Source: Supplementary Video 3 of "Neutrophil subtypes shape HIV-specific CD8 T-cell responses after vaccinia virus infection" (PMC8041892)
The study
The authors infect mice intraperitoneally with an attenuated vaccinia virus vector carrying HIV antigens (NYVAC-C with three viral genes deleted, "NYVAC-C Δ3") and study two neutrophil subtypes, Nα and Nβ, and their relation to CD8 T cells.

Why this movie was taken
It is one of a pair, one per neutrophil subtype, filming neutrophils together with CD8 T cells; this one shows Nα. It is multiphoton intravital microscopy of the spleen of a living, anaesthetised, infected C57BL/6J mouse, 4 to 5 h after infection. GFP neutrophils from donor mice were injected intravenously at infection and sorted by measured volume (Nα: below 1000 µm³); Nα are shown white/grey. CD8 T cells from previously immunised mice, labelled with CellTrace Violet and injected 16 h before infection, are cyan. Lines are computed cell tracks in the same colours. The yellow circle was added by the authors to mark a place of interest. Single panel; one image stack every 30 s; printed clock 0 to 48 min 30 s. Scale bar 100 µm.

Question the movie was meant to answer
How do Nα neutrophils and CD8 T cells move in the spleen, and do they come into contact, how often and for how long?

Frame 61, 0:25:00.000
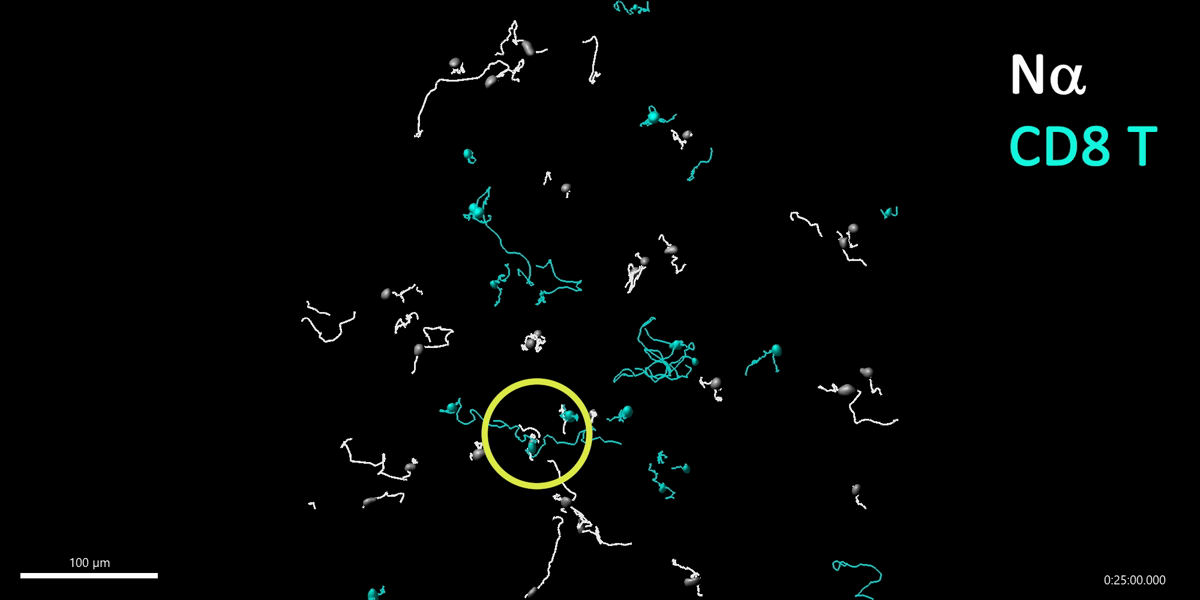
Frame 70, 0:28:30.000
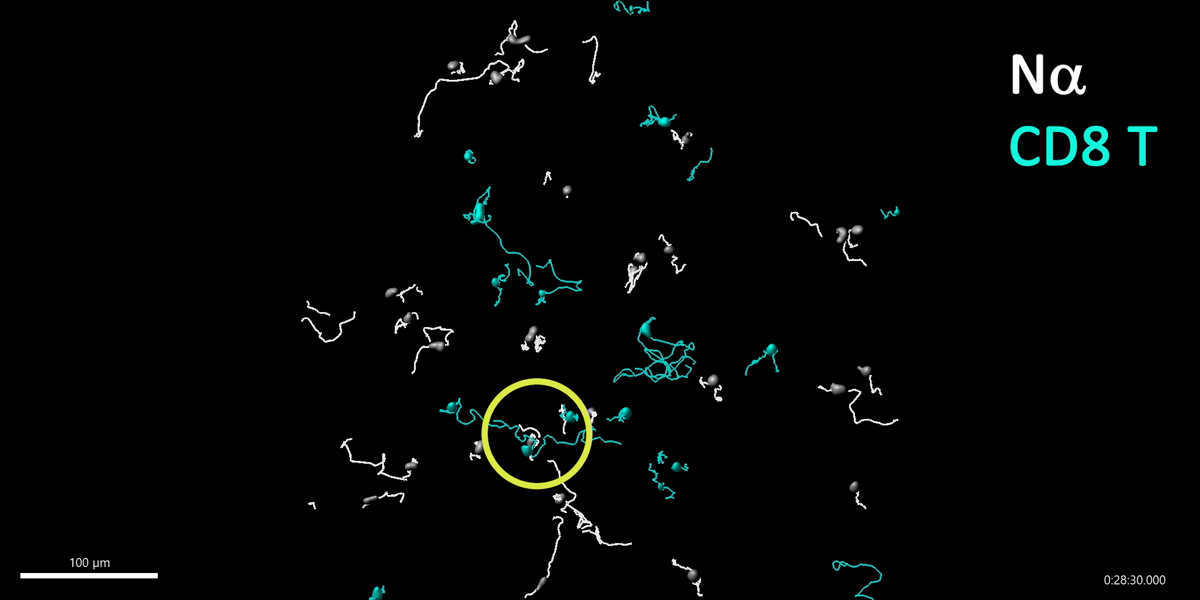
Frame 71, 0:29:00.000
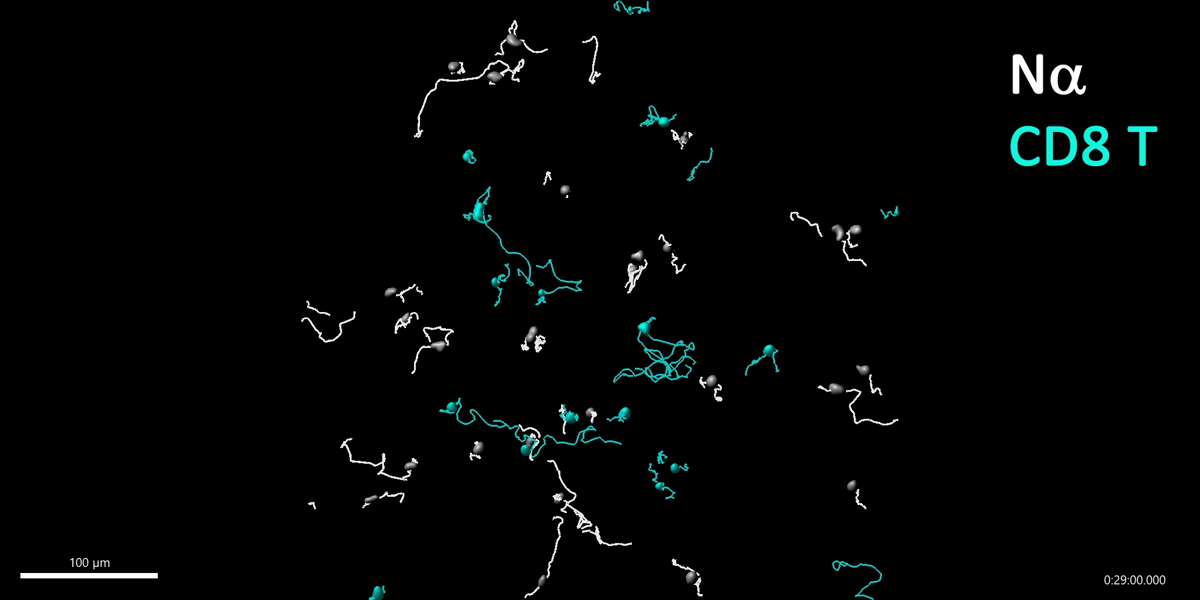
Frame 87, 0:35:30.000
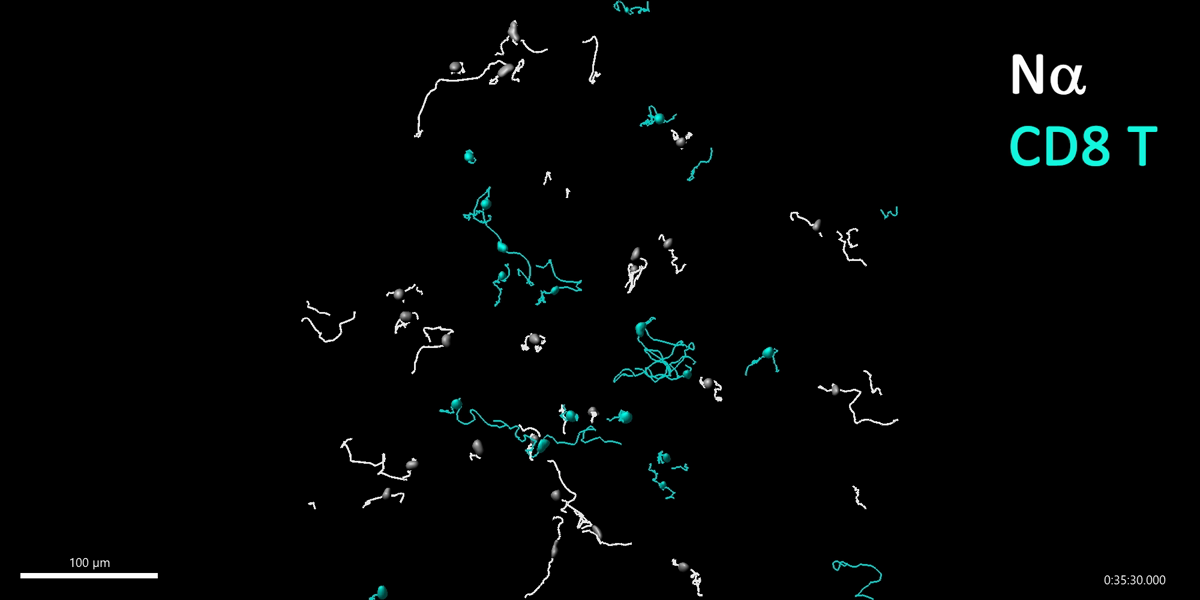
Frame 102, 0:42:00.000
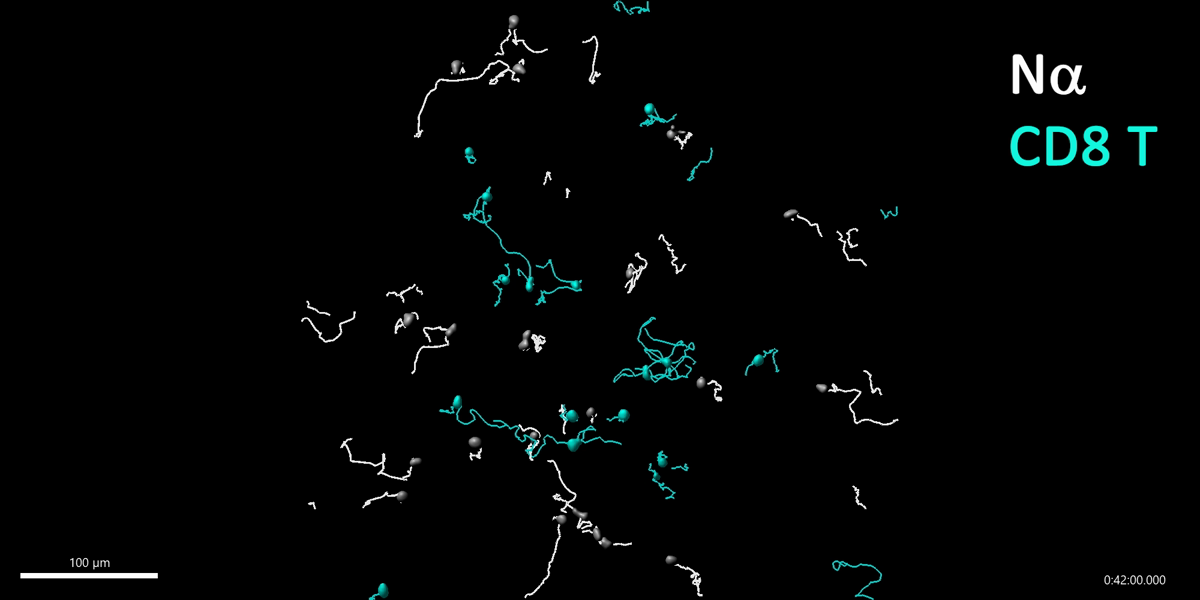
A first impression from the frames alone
Three locally confined CD8 T cells start to run within a few minutes of each other, with or without an Nα. Seen: all three stay local for about half an hour. The paired T cell then leaves at about 31-32 min and covers some 60 µm. The lower-right T cell sets off at about 35 min. The first T cell elongates at about 34-35 min and leaves its Nα for good after 37.5 min. All three outward runs have a component toward the same side of the field. Only one of the three had a visible Nα, so loss of Nα contact cannot explain the shared timing. Inference: a tissue-wide change, such as a chemokine, cytokine or blood-flow change, may have released them. The imaged volume also shifted at 29.5-30 min, so a mechanical or anaesthesia disturbance is a serious alternative. The earlier notes treat these departures as separate events. Against full synchrony, a looping T cell was already crawling at 25-28 min, and the second T cell never leaves.

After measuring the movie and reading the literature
Spleen T cells set off at staggered times
Three of eleven tracked immune T cells in a living mouse spleen set off within about four minutes of one another, but one had already been travelling, others left at other times or never, and the data do not show that a shared signal released them.

Three of eleven tracked CD8 T cells set off close together: the paired cell at 32 min, the lower-right cell by 33.5-35.5 min and the circled cell at about 34.5 min, covering about 25-60 µm by 40 min. Only two of the three had been local; the circled cell had already moved 33 µm. Two runs go right and slightly up, the third right and steeply down.

The paired movie changes the picture. Supplementary Video 4 is the same field, clock and T cells with Nβ displayed instead (mask overlap 0.89 at zero lag). It extends the record to 59 min but is not a second mouse, so there is no independent repeat. It shows that the T cells "without a neutrophil" only lacked an Nα: Nβ lay against the pair in the first 8 min and the lower-right cell at 22-30 min, in projection. Such visits did not predict later movement (p = 0.38).

Is the timing shared? Five other cells have onsets at 38.5-49 min, several moved before 30 min, and three of eleven never leave. Three of eight movers start at 32-35.5 min, against 1.5 expected (p = 0.16). Rotated onsets cluster as tightly about 90% of the time at 5-6 µm thresholds; stricter thresholds give 0.03-0.28. A planted synchrony of three cells was missed. So chance suffices, but weak coupling is not excluded.

Evidence against pure chance remains. Eight of eleven T cells are faster after 30 min, and the mean roughly doubles, with the best change at 31.5 min (p = 0.004-0.044 depending on the cells included). The three selected cells drive that date: without them it moves to 50.5 min. Onset counts, 6 before and 16 after 30 min, are not significantly uneven (p = 0.20). Neutrophils do not speed up (Nβ p = 0.85, Nα p = 0.80), which argues against general warming (inference).

The jump at 29.5-30 min is real, in nine of nine T cells tested and in both neutrophil classes. At 1-2 µm it cannot make the runs; a mechanical trigger is possible but unsupported.

The paper measures neutrophils and contacts; I found no time course of T cell movement in the text read or Figs 1, 3 and 7. Switching between confined and straight crawling is known in inflamed lung (PMC5647329), and arrest in spleen is known (PMC3063765, PMC8442869). I judge this ordinary intermittent crawling, about 65%, with gradual T cell mobilisation as main rival. The cause is untested.

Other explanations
1. Gradual, staggered gain in T cell mobility (waning antigen stop signal, cytokine, slow warming or lightening anaesthesia): about 25%. For: 8 of 11 faster after 30 min, while neutrophils are not (Nβ tracks 5.81 to 5.71 µm per 2 min, p = 0.85, 6 of 11 paired tracks faster; Nα 2.67 to 2.10, p = 0.80, 6 of 14 faster). Against: without the three named cells the best change is 50.5 min (p = 0.01), and the paired test gives p = 0.08; onset count p = 0.20. General warming should also have sped up neutrophils (inference).
2. Synchronous release at 30-35 min by a chemical or blood-flow change: about 5%. Against: p = 0.16 and 0.88-0.91 clustering tests, loose directions, 3 of 11 unresponsive. For: p = 0.03-0.09 in some strict-threshold settings. Blood vessels, chemokines and antigen are not visible, so mechanism is untested.
3. Mechanical or anaesthetic trigger from the 30 min jump: about 4%. For: real, and 2-5 min before the runs. Against: 1-2 µm, no neutrophil response, 3 of 11 cells. No records over time.
4. Drift made the runs: below 1%; 25-55 µm runs remain after correction.
5. Neutrophil visits released them. Nβ touched, in projection, 2 of the 3 named cells earlier: the pair at 0-8 min and the lower-right cell at 22-30 min. T cell displacement in the 15 min after Nβ contact did not differ (-0.01 µm, p = 0.38); during contact it was 1.05 µm per 2 min lower, not tested for significance. That would fit slowing during contact, but not a release by visits.

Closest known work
Nearest: PMC5647329 (opened, passages): effector CD8 T cells in inflamed mouse lung switch between confined and straight migration, some moving back and forth for tens of minutes first. Same kind of single-cell behaviour; differs in organ and stimulus, and shared timing is not addressed in the passages read. What is left as new is only the example in primed splenic CD8 T cells 4-5 h after vaccinia infection.
PMC3063765 (opened, passages): spleen red pulp CD8 T cells slow with antigen in Listeria infection; speed recovers by day 7. Same organ and imaging; days, not minutes.
PMC8442869 (opened, passages): memory CD8 T cells arrest in splenic monocyte clusters on antigen, 16 h after challenge; no shared release in the passages read.
PMC2902518 (opened): early splenic memory CD8 reactivation; my search words had no match.
Searches for synchronous T cell onset found no match; not exhaustive.

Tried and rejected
Drift as the cause: a real 1-2 µm step; removed, runs remain. Neutrophils as internal control: no change, tested per track. Onset clustering: null at 5-6 µm, borderline at 8-10 µm; planted synchrony detected only at 5 or more of 8 cells (3 of 8 planted gave p = 0.25). Test of the named window, 3 of 8, p = 0.16. Nβ visits as trigger: no effect. Automatic tracking stumbled on track-line knots and merged the pair, so the pair before 32 min is one blob and which member left is unknown; the tangled looping cells, the cells at the field edge and two short tracks were left out. The two P tracks in a check followed the wrong cell and were replaced in a check. The NE track may join two cells (inference).

